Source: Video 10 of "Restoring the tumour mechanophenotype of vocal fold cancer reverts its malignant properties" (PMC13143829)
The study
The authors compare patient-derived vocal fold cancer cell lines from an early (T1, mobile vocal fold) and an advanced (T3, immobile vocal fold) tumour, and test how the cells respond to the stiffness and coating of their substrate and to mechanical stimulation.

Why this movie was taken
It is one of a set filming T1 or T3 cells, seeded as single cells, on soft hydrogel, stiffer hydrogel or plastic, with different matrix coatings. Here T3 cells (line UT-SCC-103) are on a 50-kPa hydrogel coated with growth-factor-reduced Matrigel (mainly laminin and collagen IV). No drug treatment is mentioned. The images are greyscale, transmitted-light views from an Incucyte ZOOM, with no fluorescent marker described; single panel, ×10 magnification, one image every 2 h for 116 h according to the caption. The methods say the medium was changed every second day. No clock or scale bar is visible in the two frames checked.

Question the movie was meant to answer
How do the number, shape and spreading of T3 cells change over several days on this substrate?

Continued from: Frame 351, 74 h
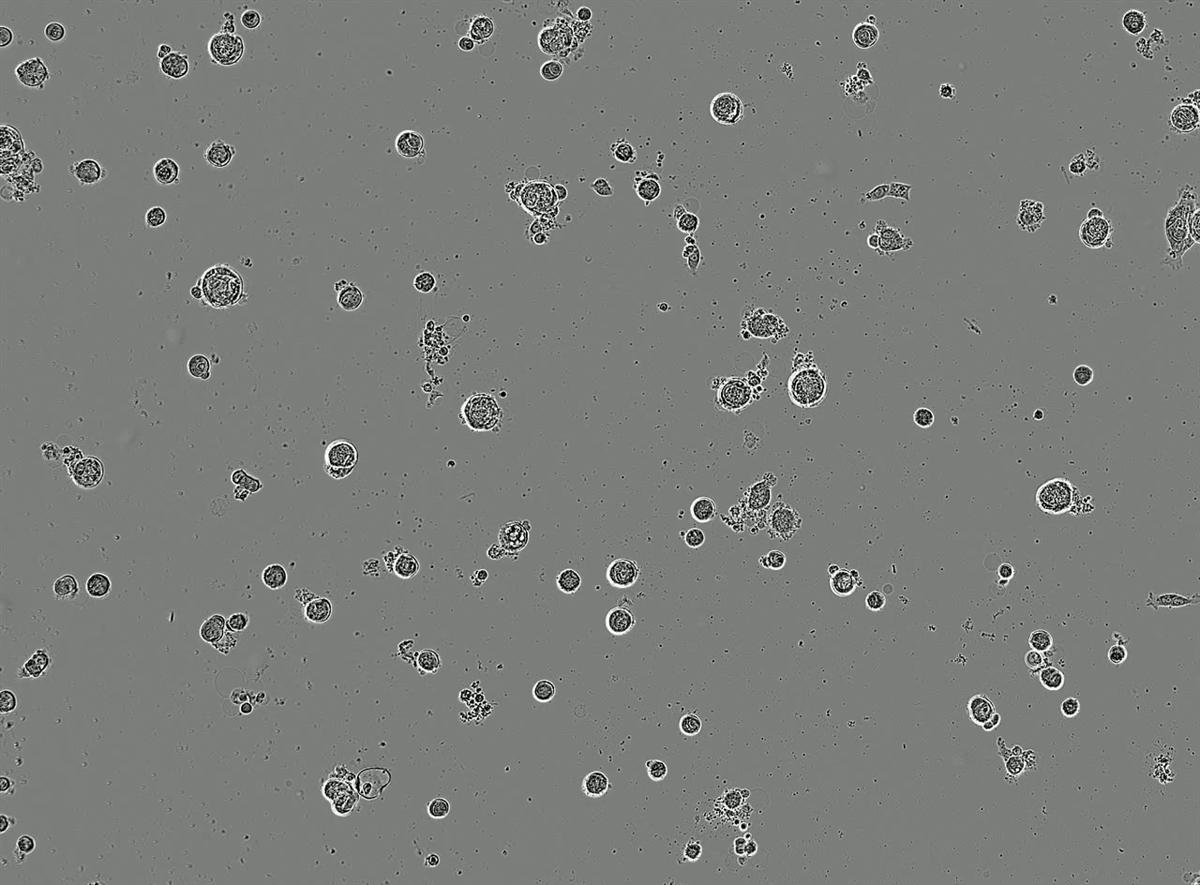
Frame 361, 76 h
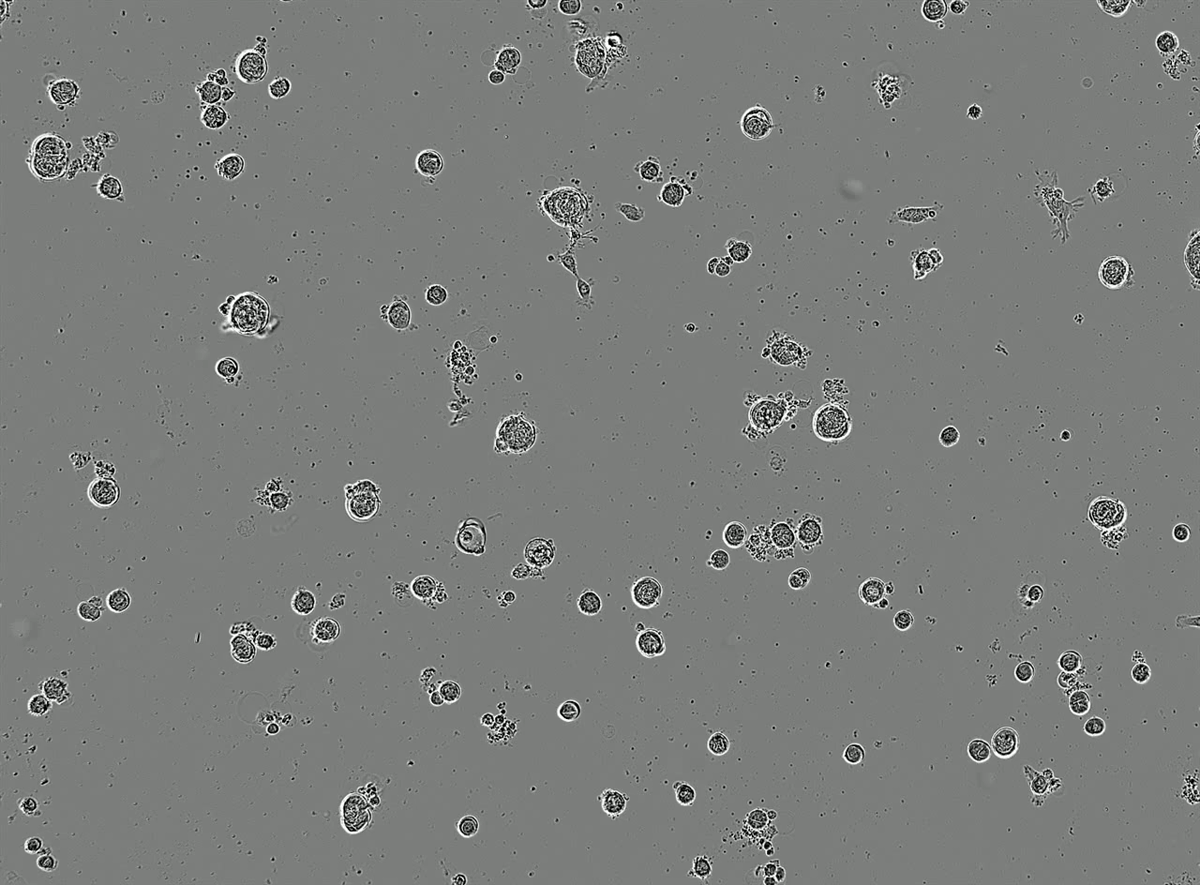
The T3 aggregates stay cohesive but poorly anchored, while a few cells still spread. The field returns to its earlier framing, so that displacement is again not migration. With this allowed for, the sphere at mid-left appears to have rolled, because its granular crescent now sits on the opposite side. The two-lobed aggregate at the left edge is now one rounded mass with only a faint crease, probably a fusion that took more than 10 h from first contact. A round cell at right is missing from its old place and one appears farther down, perhaps the same cell carried loose.

Spreading re-emerges locally. Cells below the upper-centre aggregate draw out into a strand with long processes, and a compact cluster at upper right probably opened into a branched, spiky shape. The cell that had turned angular flattens further into an elongated form, so its grip is growing.

The mid-left dumbbell becomes a round cell among granules, suggesting partial death, so its compaction did not last. The lump near the left edge stays compact and a neighbouring sphere now touches it. The ruptured shell has left its cluster; a vacuolated body farther up could be newly swollen or carried in. Net growth remains unseen.

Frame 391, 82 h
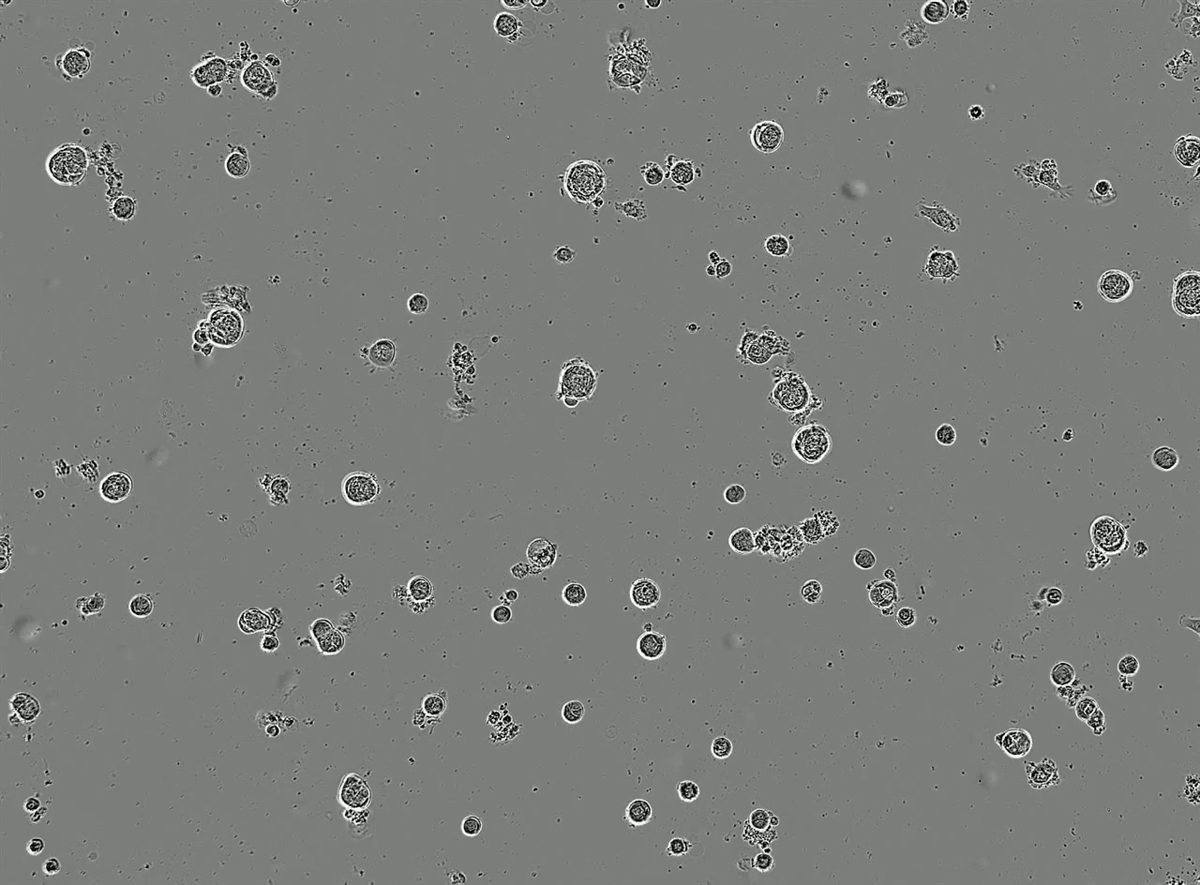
The T3 cells remain locally contractile, and traction between cells can now move whole aggregates. The strand below the upper-centre aggregate breaks up by 78 h: the aggregate rounds, leaving two separate small cells. One crawls or drifts downward and elongates by 80 h, while the large aggregate below moves toward it; by 82 h that aggregate sits where the spindle was and the spindle is no longer distinct. It was probably captured, perhaps after pulling the aggregate in, though flow could also have brought them together.

The branched group at upper right contracts by 78 h and re-extends by 80 h, while the spindle beside it stays spread, so grip still differs between cells. Two large centre-right aggregates meet by 80 h but stay distinct, again showing contact preceding any fusion.

Below them, an intact cell at 80 h gives way to granules by 82 h, consistent with death. The vacuolated body vanishes by 78 h, through rupture or detachment. Net growth remains unseen.

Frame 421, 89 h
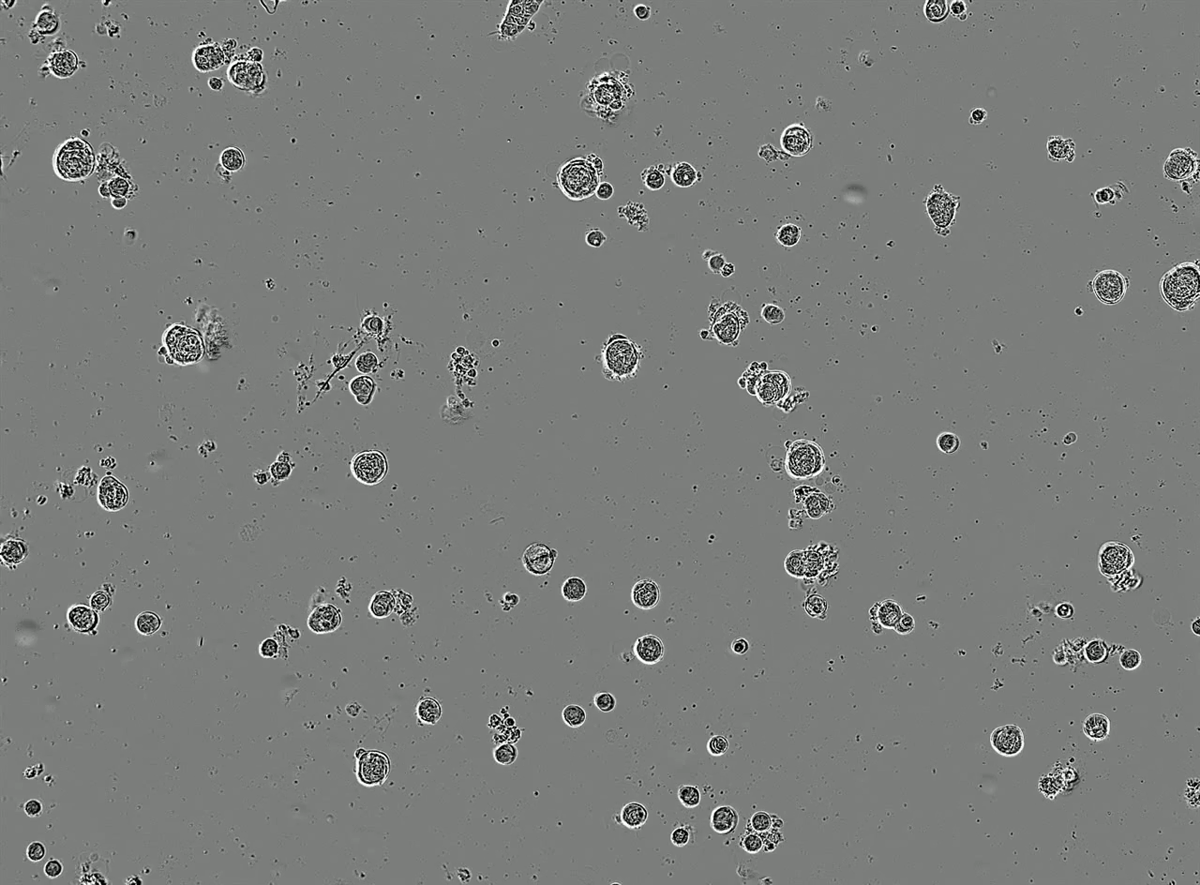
The T3 cells still contract faster than they hold on. At upper right, a spindle joins the spiky group beside it by 84 h, and the combined body is a compact lump by 86–89 h; the neighbouring thin, branched cell also appears to have pulled in. The central aggregate draws to a point at 84–85 h, then is a sphere by 89 h. Brief adhesion followed by actomyosin recoil fits each sequence.

Cohesion is reversible too. The two large centre-right aggregates move apart, so their contact at 80 h was not necessarily a step toward fusion. At lower left, a two-lobed body does become one oval mass by 84 h.

At mid-left, a cell spreads into a teardrop by 84 h, but by 86 h a few small round bodies occupy its place, and by 89 h round cells, granules and a long, thin process lie there. Division, fragmentation or incoming cells could explain this; a round cell that appears nearby only at 86 h suggests some are loose. Net growth remains unseen.

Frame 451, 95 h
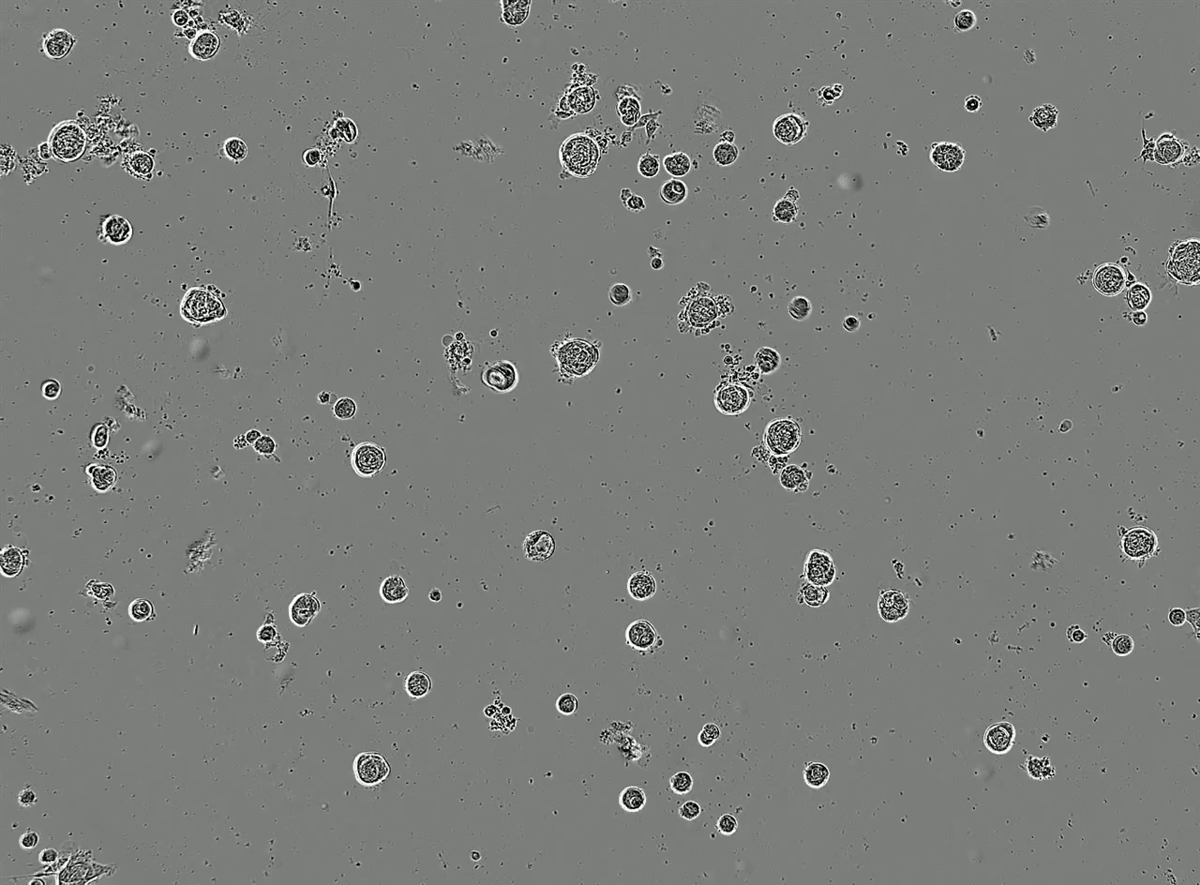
The T3 aggregates survive as cohesive cores while cells at their margins die or come loose. The granular lump on a centre-right aggregate scatters between 89 and 91 h, leaving an intact sphere among fragments that thin out by 95 h. This fits selective death of poorly integrated cells. The aggregate just above it turns angular and then rounds again, ringed by small bodies.

Compaction still follows brief traction. The upper-centre aggregate stretches out by 93 h but is rounded by 95 h, and the compact lump at upper right becomes a sphere. Farther down on the right, a large cell and its small neighbours become one round mass. Some grip persists, because an aggregate near the right edge has long processes at 95 h.

Round cells come and go near the centre, and pale debris appears by 95 h where no cell stood before. Drift, perhaps from a medium change, is therefore likelier than division. The mid-left strand also leaves its place; a spindle farther up may or may not be the same group. Net growth remains unseen.

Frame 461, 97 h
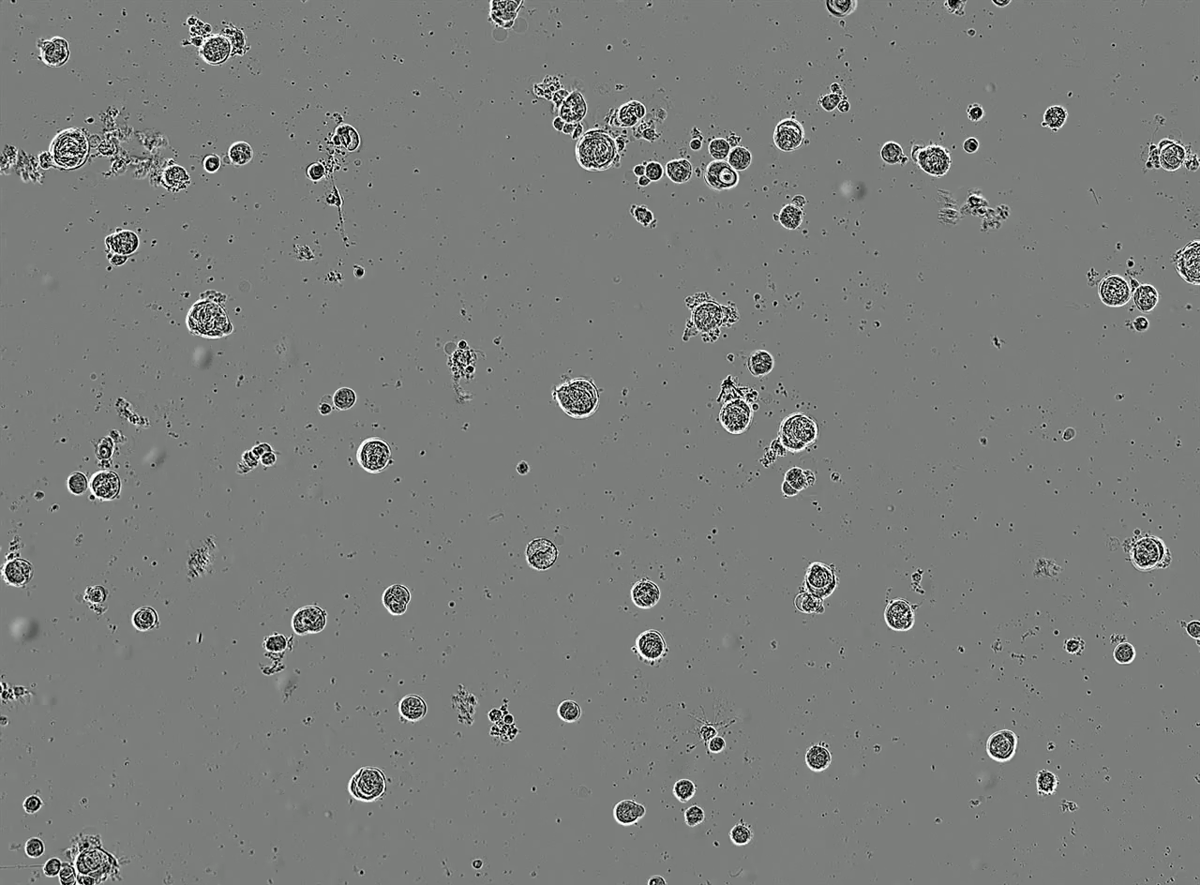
The T3 aggregates are sorting further into anchored and loose bodies, and little of their traction lasts. Three loose cells around the central granule-ringed aggregate disappear from their places while new round cells turn up beside other aggregates, and pale debris fields vanish and reappear elsewhere. Across the field, though, most bodies move no farther than in an ordinary 2-h step, so rolling or crawling of a few weakly held cells is enough and no general flow is needed. Such exchanges still argue against reading the new cells as daughters. The aggregate left of centre loses its ragged margin and lies lower, and the vacuolated cell beside it is gone, through detachment, rupture or merging.

Contraction continues: the right-edge aggregate loses the long processes I took as grip at 95 h, and the flattened lower-left group gathers into a rounded mass. Some adhesion remains, because the thin strand at upper left stays put and a small lower-centre cell now bears fine radiating spikes.

Granules bridging two centre-right aggregates have parted, so dying material probably links bodies only weakly. Net growth remains unseen.

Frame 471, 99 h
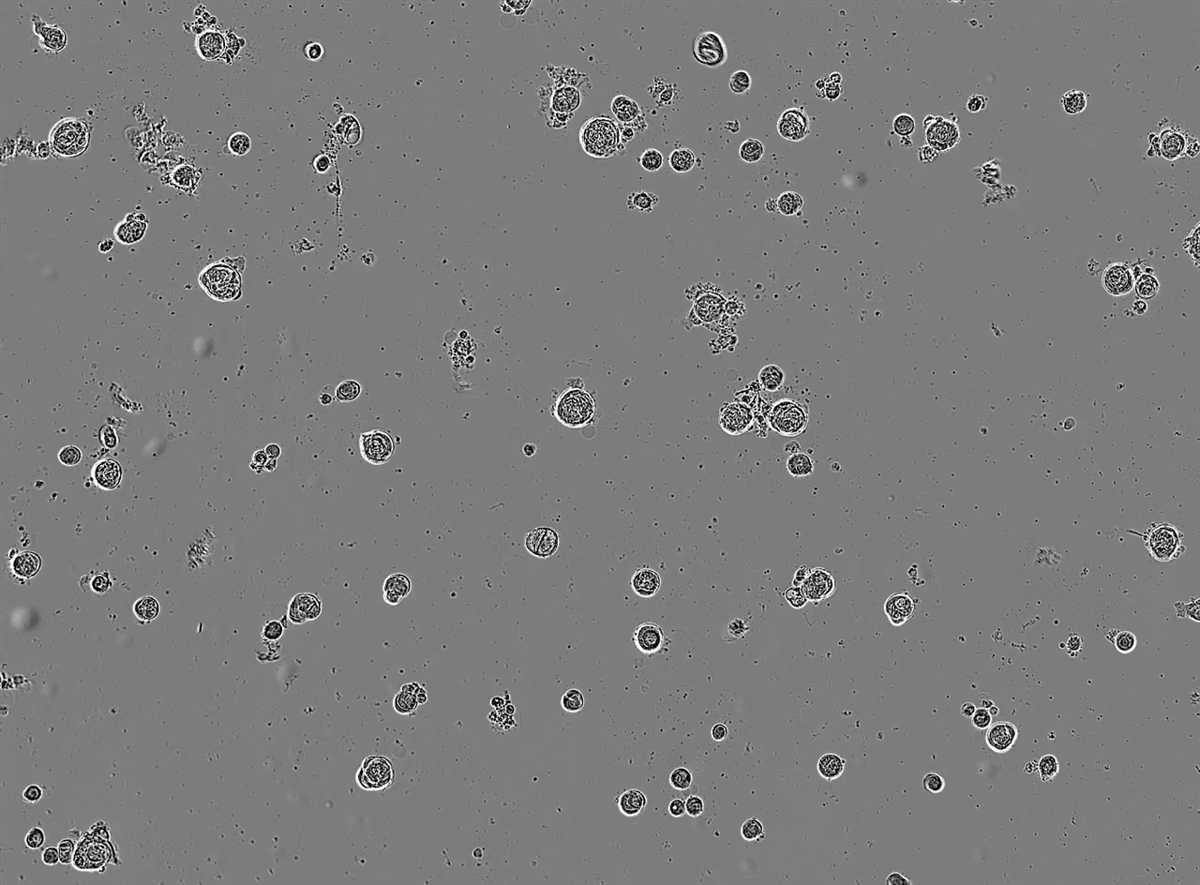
The T3 cells split between cohesive gathering and loose drift. At centre-right, the two large aggregates and a smaller round cell draw in around a spiky, granular strand that spans the gap between them. The strand could include a live cell pulling them together, or sticky material could have caught drifting bodies; either way, my 97 h reading that such links are weak was premature.

Anchorage remains unreliable elsewhere. The lower-centre cell is no longer recognisable by its radiating spikes, with only a smooth round cell nearby, so I should not have counted those spikes as stable adhesion. The trio containing a vacuolated cell disperses, and a vacuolated body farther up could be that cell displaced. Small cells now sit against the lower-right aggregate, probably carried in.

Limited traction persists: the top-left aggregate draws to a point, the right-edge one bears a thin process, and the lower-left group keeps angular margins, while the thin upper-left strand stays put. Net growth remains unseen.

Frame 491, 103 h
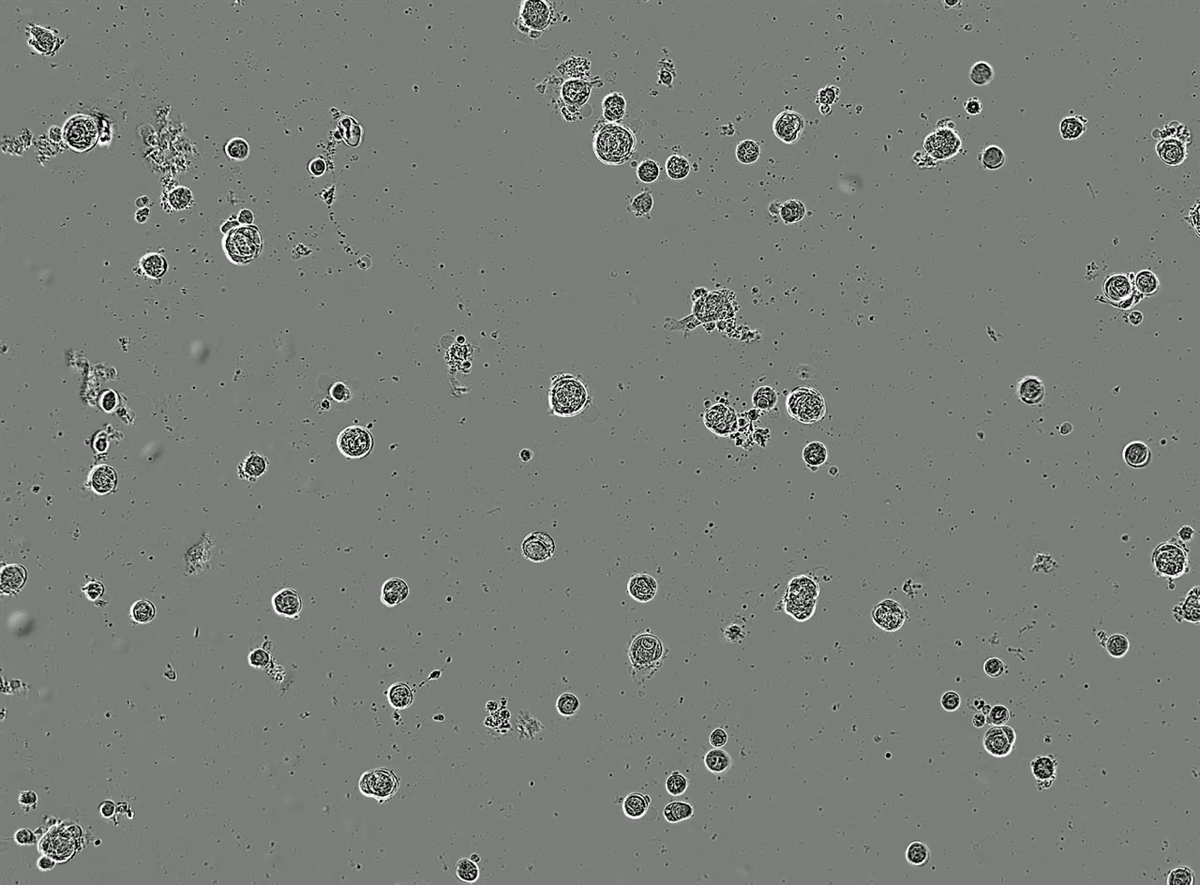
The T3 aggregates keep pulling themselves round, yet tension on the surface keeps returning elsewhere. At upper left, a triangular aggregate is a smooth sphere by 101 h, a small grape-like group becomes one compact body, and the right-edge aggregate loses its thin process. Cortical contraction and cell–cell cohesion probably outcompete adhesion there. The upper-left strand is now a shrunken triangular body with a slack, beaded trail, so the stable anchorage I credited it with has failed, probably by retraction or degeneration.

Other bodies take hold. A lower-centre body that had been a smooth sphere puts out a thin, irregular margin by 101 h and extends it further by 103 h, which looks like early spreading. The upper-centre granular aggregate stretches into a spindle at 101 h and rounds again by 103 h, the top-left one is pointed, round and pointed again, and the central granule-ringed aggregate extends a wedge-shaped process.

Cohesion is selective. A lower centre-right pair forms one oblong mass, whereas the granule-linked aggregates above draw close by 101 h and part by 103 h, one keeping the granules; that link did not lead to fusion.

The striped, probably vacuolated cell at the top disappears by 101 h, while isolated round cells turn up at right. Movement of loose cells explains both more easily than death and division, and net growth remains unseen.

